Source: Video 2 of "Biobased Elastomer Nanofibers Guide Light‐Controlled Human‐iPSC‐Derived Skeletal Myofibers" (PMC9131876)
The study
The authors electrospin a new polyurethane-urea elastomer into aligned nanofibre sheets, grow muscle cells on them, and compare these cultures with cultures on ordinary tissue culture plastic.

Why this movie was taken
It is one of two brightfield recordings of cultures given blue light. The cells are skeletal myofibres differentiated from human iPSCs carrying a doxycycline-inducible PAX7 transgene and the light-gated channel ChR2-YFP. No fluorescence is shown; grey levels are transmitted light only. The file has no caption; from the text and file order this is probably the culture on a suspended, Matrigel-coated aligned nanofibre sheet, with the plastic control in Video 1. In the paper's analysis the nanofibre axis is 0°/180°. Stimulation was a single 0.5 s, 470 nm pulse, on days 8 to 20 of myotube differentiation; the day filmed and the pulse's place in the clip are not given. Recording was at 20 frames per second; the clip's playback interval is not confirmed. Single panel, scale bar 200 µm.

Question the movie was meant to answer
Does the culture move around a blue light pulse, and if so where, in which direction, and what happens to the cells' arrangement?

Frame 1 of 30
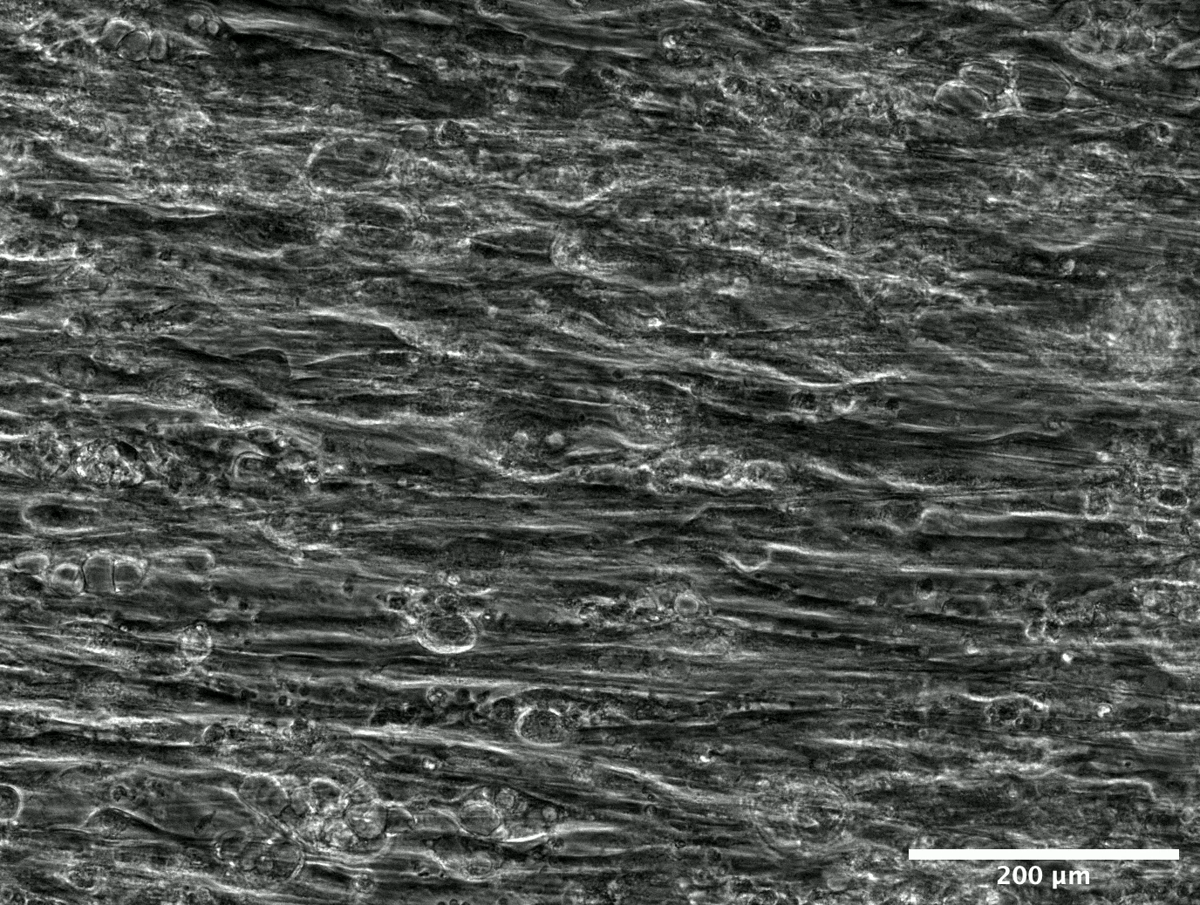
These are human skeletal myofibres, multinucleate cells formed when iPSC-derived myogenic progenitors fuse, here packed into a sheet that probably lies on a suspended layer of aligned nanofibres. The myofibres run nearly parallel across the whole field as long, thin bands that often extend past 200 µm. This fits contact guidance, in which myoblasts elongate and fuse along the fibres beneath them, though brightfield does not clearly separate myofibre edges from nanofibres. Rounded and blister-like bodies sit singly or in clusters among the bands; they are probably unfused, dying or retracted cells, which are common in such cultures.

The experiment asks whether light can drive this sheet. In muscle generally, blue light opens ChR2, cations enter and depolarise the membrane, and the voltage sensor Cav1.1 opens RyR1 so that the sarcoplasmic reticulum releases calcium. Myosin then pulls on actin and the sarcomeres shorten along the cell's length. Aligned cells should therefore pull mainly along one shared axis, against their attachments to matrix and neighbours.

For now the sheet is continuous and anchored, with no obvious tears or detached myofibres. A single frame cannot tell whether it is relaxed or already under active tension, so this arrangement serves as the reference for any later displacement.

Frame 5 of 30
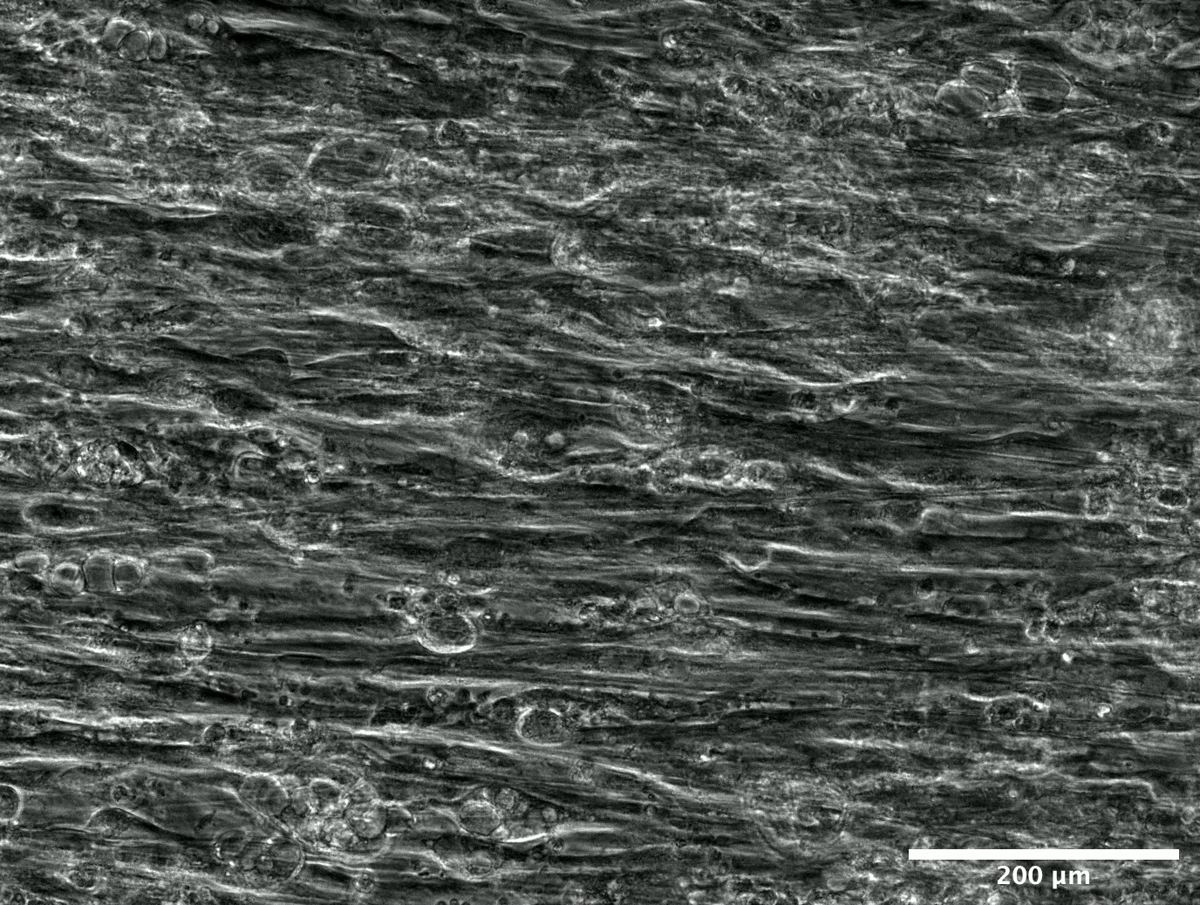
The myofibre sheet rests through frame 4: individual bands, the rounded bodies lodged between them and the clusters of blister-like cells hold their places to within about 0.1 µm. No twitch is visible, so the myofibres are either at rest or holding a steady tension balanced by their attachments to matrix and neighbours. Displacement reports changes in force, so it cannot separate these two states. The stillness also suggests little spontaneous contraction here, although cultured myotubes often twitch without stimulation.

In the last step, to frame 5, the sheet probably starts to pull. Most bands shift only about 0.2 µm along the shared axis, but a band near one edge of the field shifts up to about 0.9 µm. This is small, yet several times the movement of the preceding frames. A few myofibres may have begun to shorten, or a slight shift of the stage may contribute. The pulse is not marked, so nothing in the image says whether the light is already on.

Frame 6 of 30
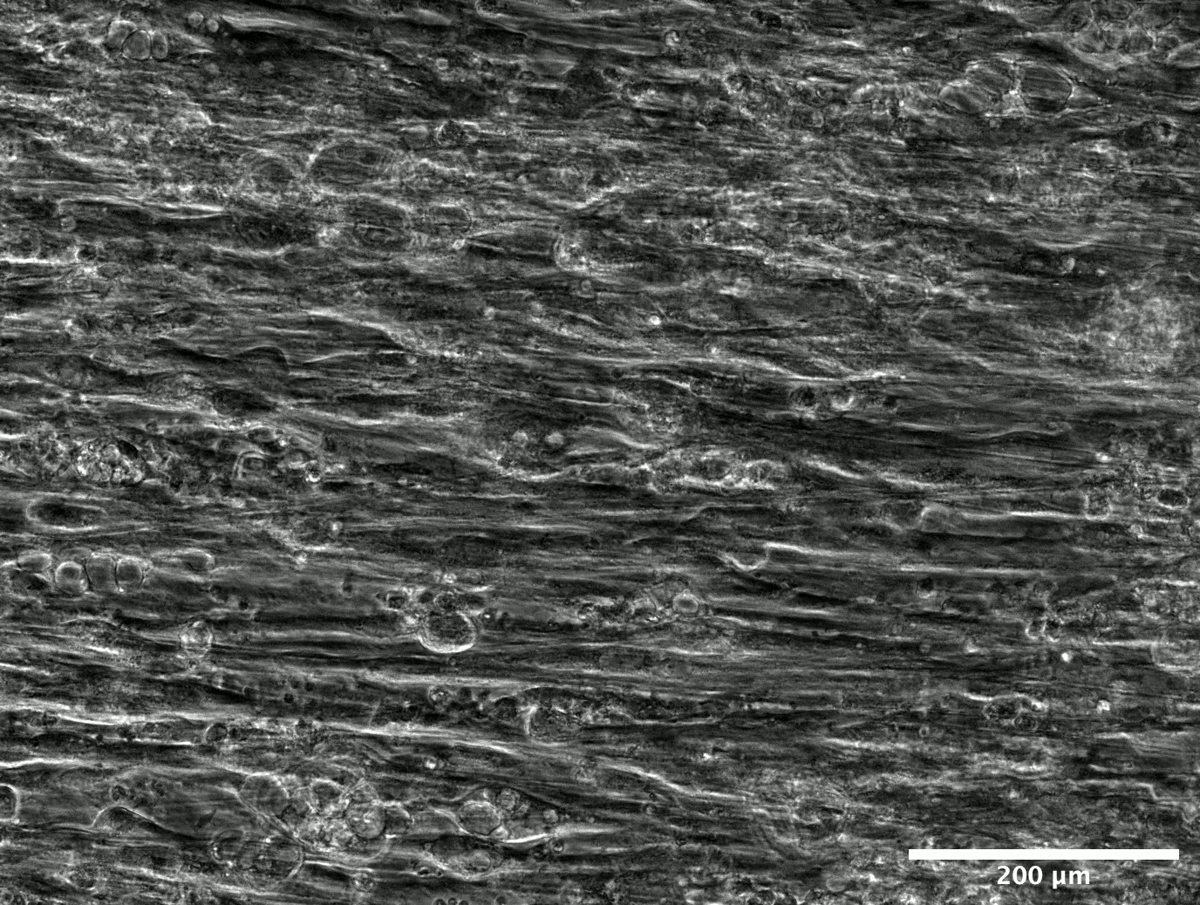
The myofibres start to contract together here: within one frame interval nearly the whole sheet is displaced, typically by about 1 µm and in the most mobile tenth by more than 2 µm. The row of rounded bodies and the oval body above it slide about 2 µm along the shared axis toward the large blister-like body, while the dark hump several bands away slips about 1 µm the opposite way. Opposed directions rule out stage drift as the main cause.

The strongest local change is in the band beyond the blister. A rounded body there loses its closed outline as its bright edge is pulled about 5 µm along the axis, away from the small dark bodies beside it. A loosely attached cell or myofibre end is probably being dragged or deformed. The blister itself moves by only about 0.7 µm.

Many places also shift across the axis or change clarity, so the sheet probably bulges or tilts as myofibres thicken. Mature skeletal myofibres are not electrically coupled as heart cells are, so such a simultaneous onset suits a shared trigger such as light. Mechanical dragging by a few active cells could also spread the movement, and the pulse is unmarked.

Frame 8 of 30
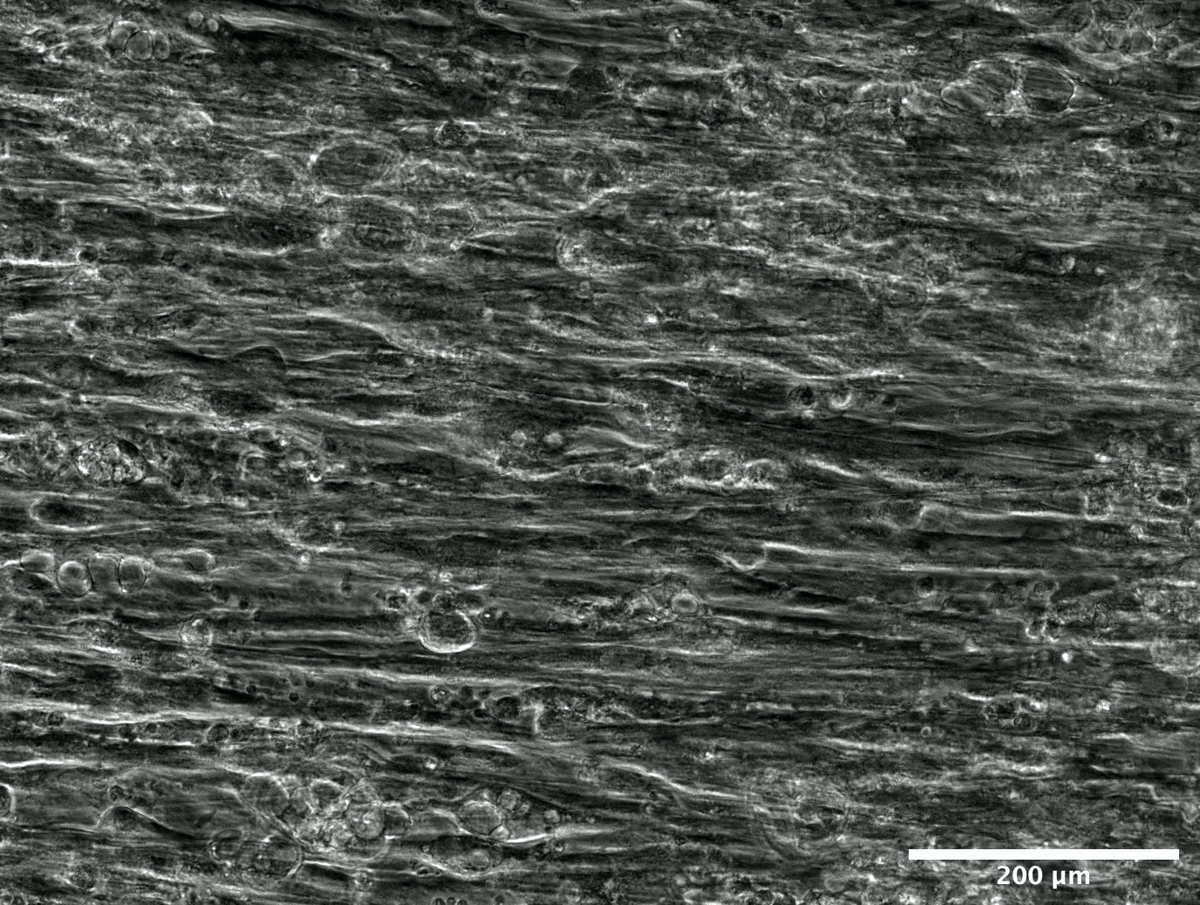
The contraction continues across the sheet along the myofibre axis, each step somewhat smaller than the abrupt first one. The row of rounded bodies and the oval body above it both slide about another 2 µm toward the large blister-like body, and the hooked body goes the same way by about 1.5 µm. The granular cluster moves less than 0.5 µm and the blister hardly at all. The dark hump meanwhile slips a further 1.5–2 µm in the opposite direction, so separate bands already pull past one another toward different anchorage points.

The bright edge of the body that lost its outline is drawn about 7 µm further, opening a growing space behind it. That is far more than its neighbours move, so its attachment to them is probably giving way.

The hooked body also fades, and the rounded body below the row shifts about 1 µm across the axis. The sheet therefore probably tilts or rises a little, as it could if shortening myofibres thicken or a suspended layer flexes, though a focus change could contribute.

The rounded bodies are probably passive passengers, reporting tension in the myofibres beneath. The parallel arrangement is intact apart from that one local separation.

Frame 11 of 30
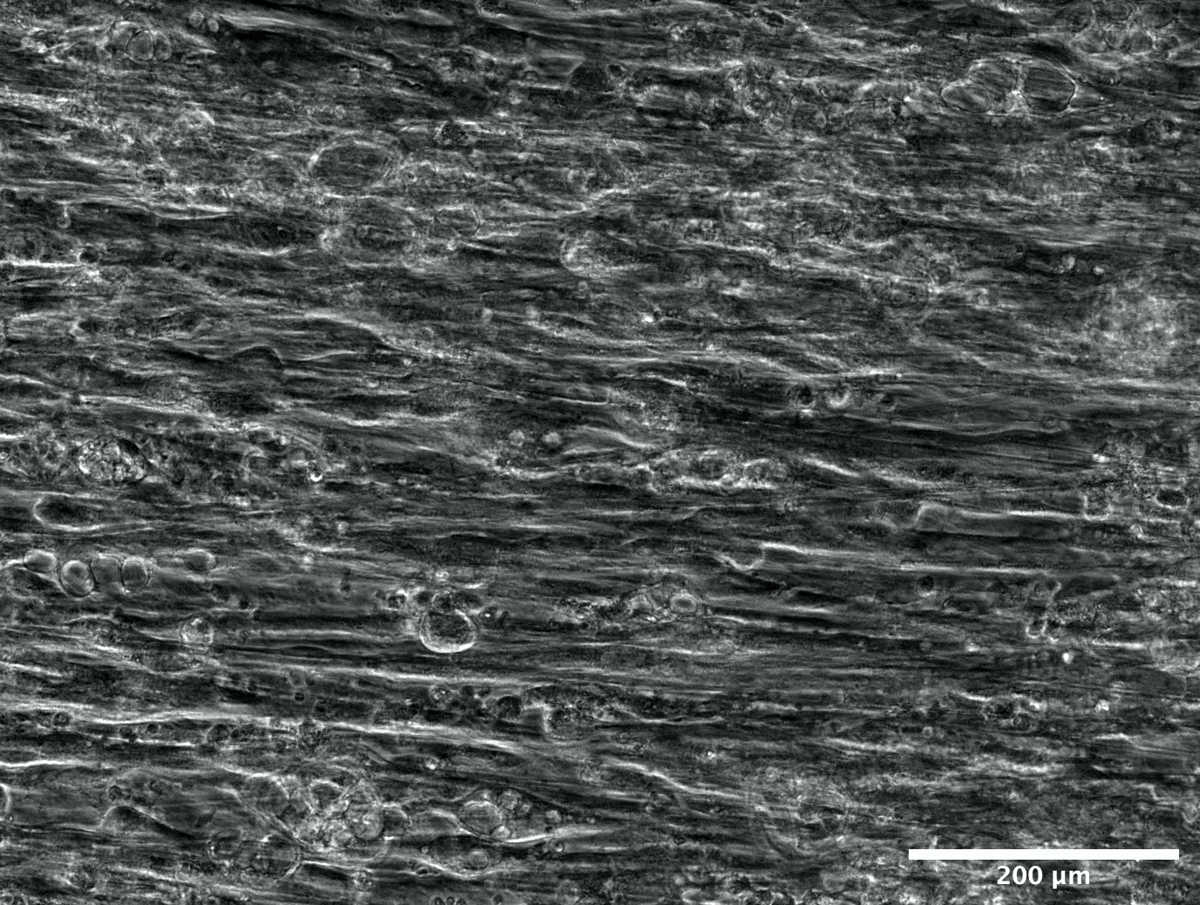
The myofibres keep building tension, and neighbouring bands slide further past one another along the shared axis. The row of rounded bodies and the oval body above it move another 2 µm or so toward the large blister-like body. The dark hump moves about 2 µm the opposite way, and the spindle-shaped body beside it goes with it by about 1 µm. The large oval cell does not join that slip; it drifts by about 0.5 µm along the axis and as much across it. The granular cluster and the large blister hardly move.

The spindle-shaped body fades while the oval cell's outline sharpens, so parts of the layer probably also rise or tilt.

The bright edge beyond the blister is drawn another 7 µm, widening the space behind it. Elsewhere the steps are becoming smaller, as expected when shortening myofibres meet growing resistance from stretched matrix and neighbours. A fast start that slows in this way resembles active contraction more than passive settling. The bands remain parallel, and no gap opens elsewhere.

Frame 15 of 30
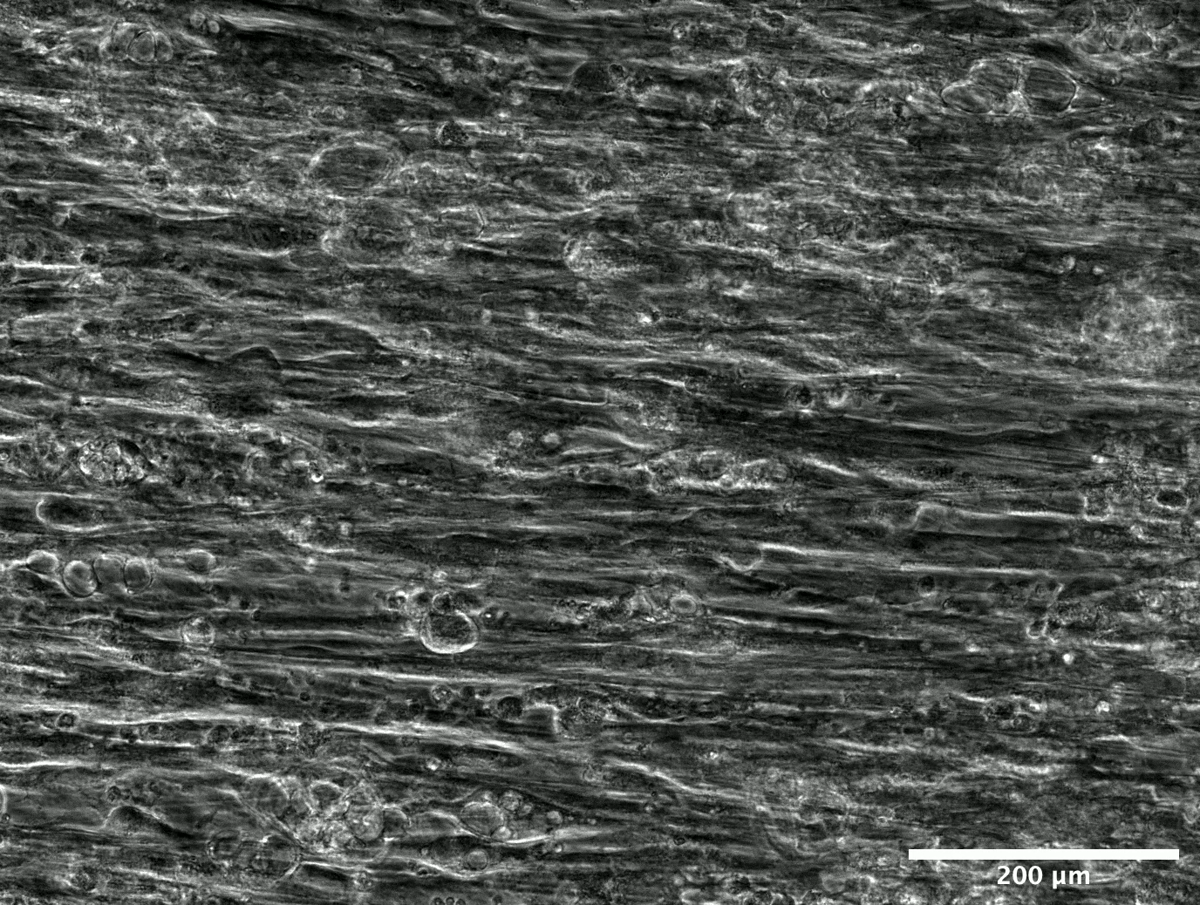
The myofibres are still shortening, but ever more slowly, so active pull and resistance are approaching balance. The row of rounded bodies and the oval body above it move another 1.5–2 µm along the shared axis, as before. The dark hump continues the opposite way by about 1 µm, so the opposed slip of neighbouring bands is still going on. The granular cluster follows by less than 0.5 µm and the blister-like body barely moves.

The row now shows where the tissue shortens. Its close-packed members travel together, but the separate body at the end nearest the blister has moved only about 1 µm, so the stretch between them, about 60 µm long at rest, has shortened by roughly a tenth. Strain is therefore concentrated in short segments, probably where active myofibres pull against firmer ones.

The bright edge beyond the blister is pulled another 7 µm, now about 27 µm from where it began.

Movement in one direction without recoil suggests one maintained contraction more than repeated relaxing twitches. A response to a light pulse could do this, but so could a spontaneous contraction. The bands remain parallel.

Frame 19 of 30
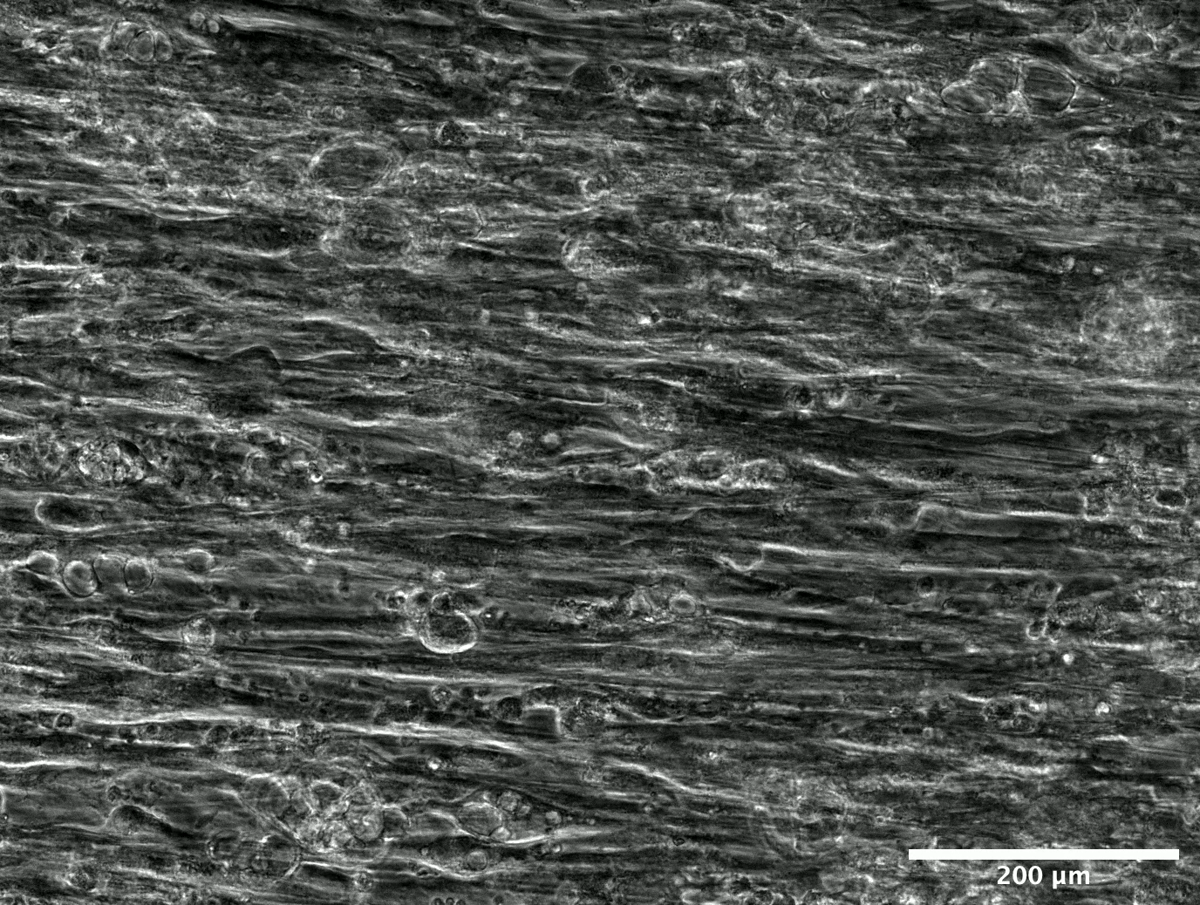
The myofibre sheet passes its greatest shortening and just begins to relax. Displacement peaks around frames 17–18, when the row of rounded bodies lies nearly 8 µm and the dark hump about 6 µm, in opposite directions, from their resting places. The row and hump then hold to within about 0.2 µm. The oval body above the row has already slid back by almost 1 µm, and the bright-rimmed cell several bands away by about the same. The granular cluster and the large blister-like body differ by less than 0.5 µm.

Tension therefore seems to fall earlier in some bands than in others. Myofibres with faster relaxation, or with stiffer attachments pulling them back, would recoil first. A muscle relaxes as the sarcoplasmic reticulum takes calcium back up, though nothing here reports calcium. In intact ChR2 mouse muscle, force under continuous light peaks and then declines while the light is still on (PMC4475236), so the start of relaxation need not mark the end of a pulse.

The bright edge beyond the blister has reached about 29 µm from its start and also stops. The bands remain parallel.

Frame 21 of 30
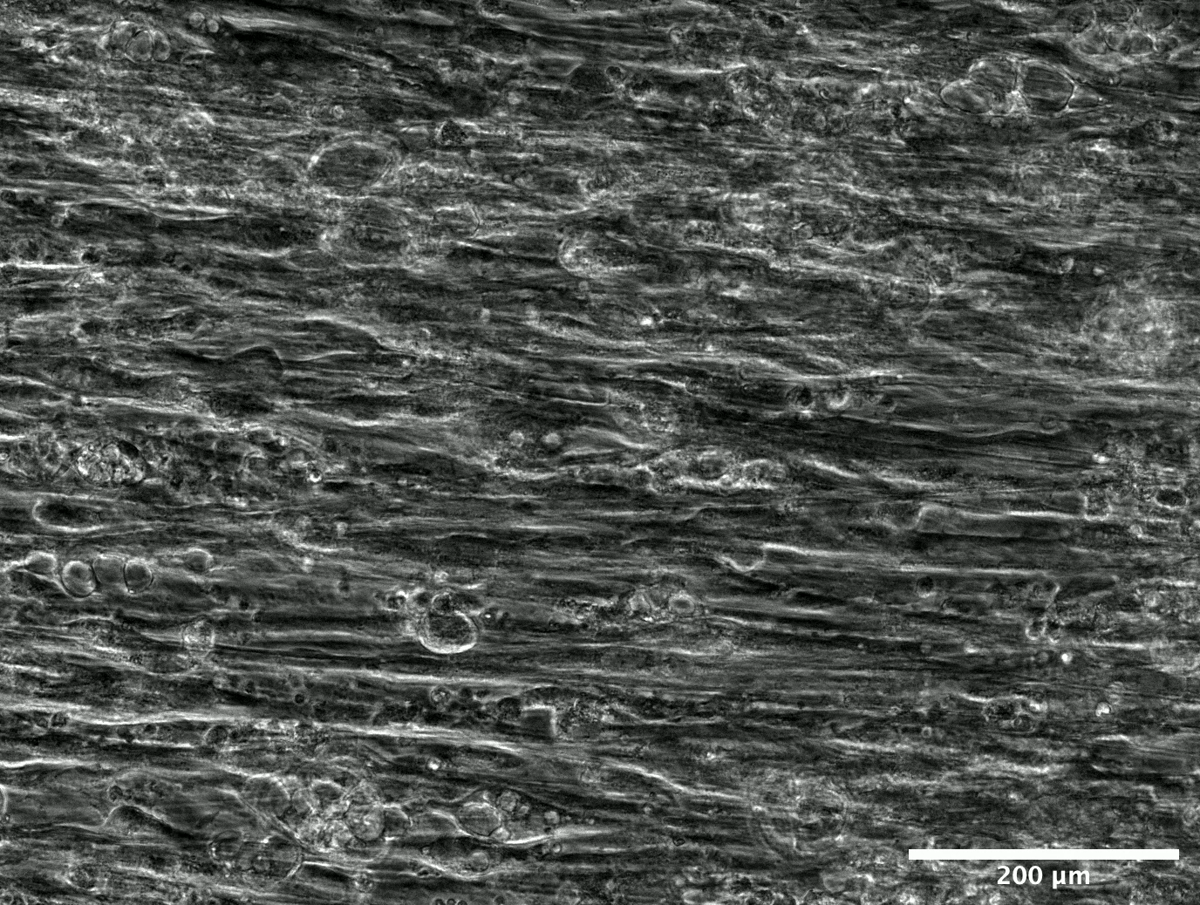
The myofibre sheet is now clearly relaxing, and nearly every band that was displaced slides back in its own direction. The row of rounded bodies moves about 1 µm and the oval body above it about 1.5 µm away from the large blister-like body, which stays put, and the granular cluster returns by somewhat less than 1 µm. The dark hump, which had been pulled the opposite way, returns by about 1.5 µm, and the bright-rimmed cell several bands away by a similar amount.

Reversal in opposite directions at once is what elastic recoil predicts. A fresh contraction on one side would more simply pull everything the same way. As active tension falls, probably because calcium is pumped back into the sarcoplasmic reticulum, stretched matrix attachments and neighbours draw the bands home. A suspended elastic layer would help, as described for iPSC myofibres on similar nanofibres, whose recoil runs mainly along the fibre axis (PMC10478173).

The bright edge beyond the blister also slides back by about 3 µm, so it is still partly tethered. The rounded body below the row changes clarity, so the layer probably also changes height slightly. Alignment is unchanged.

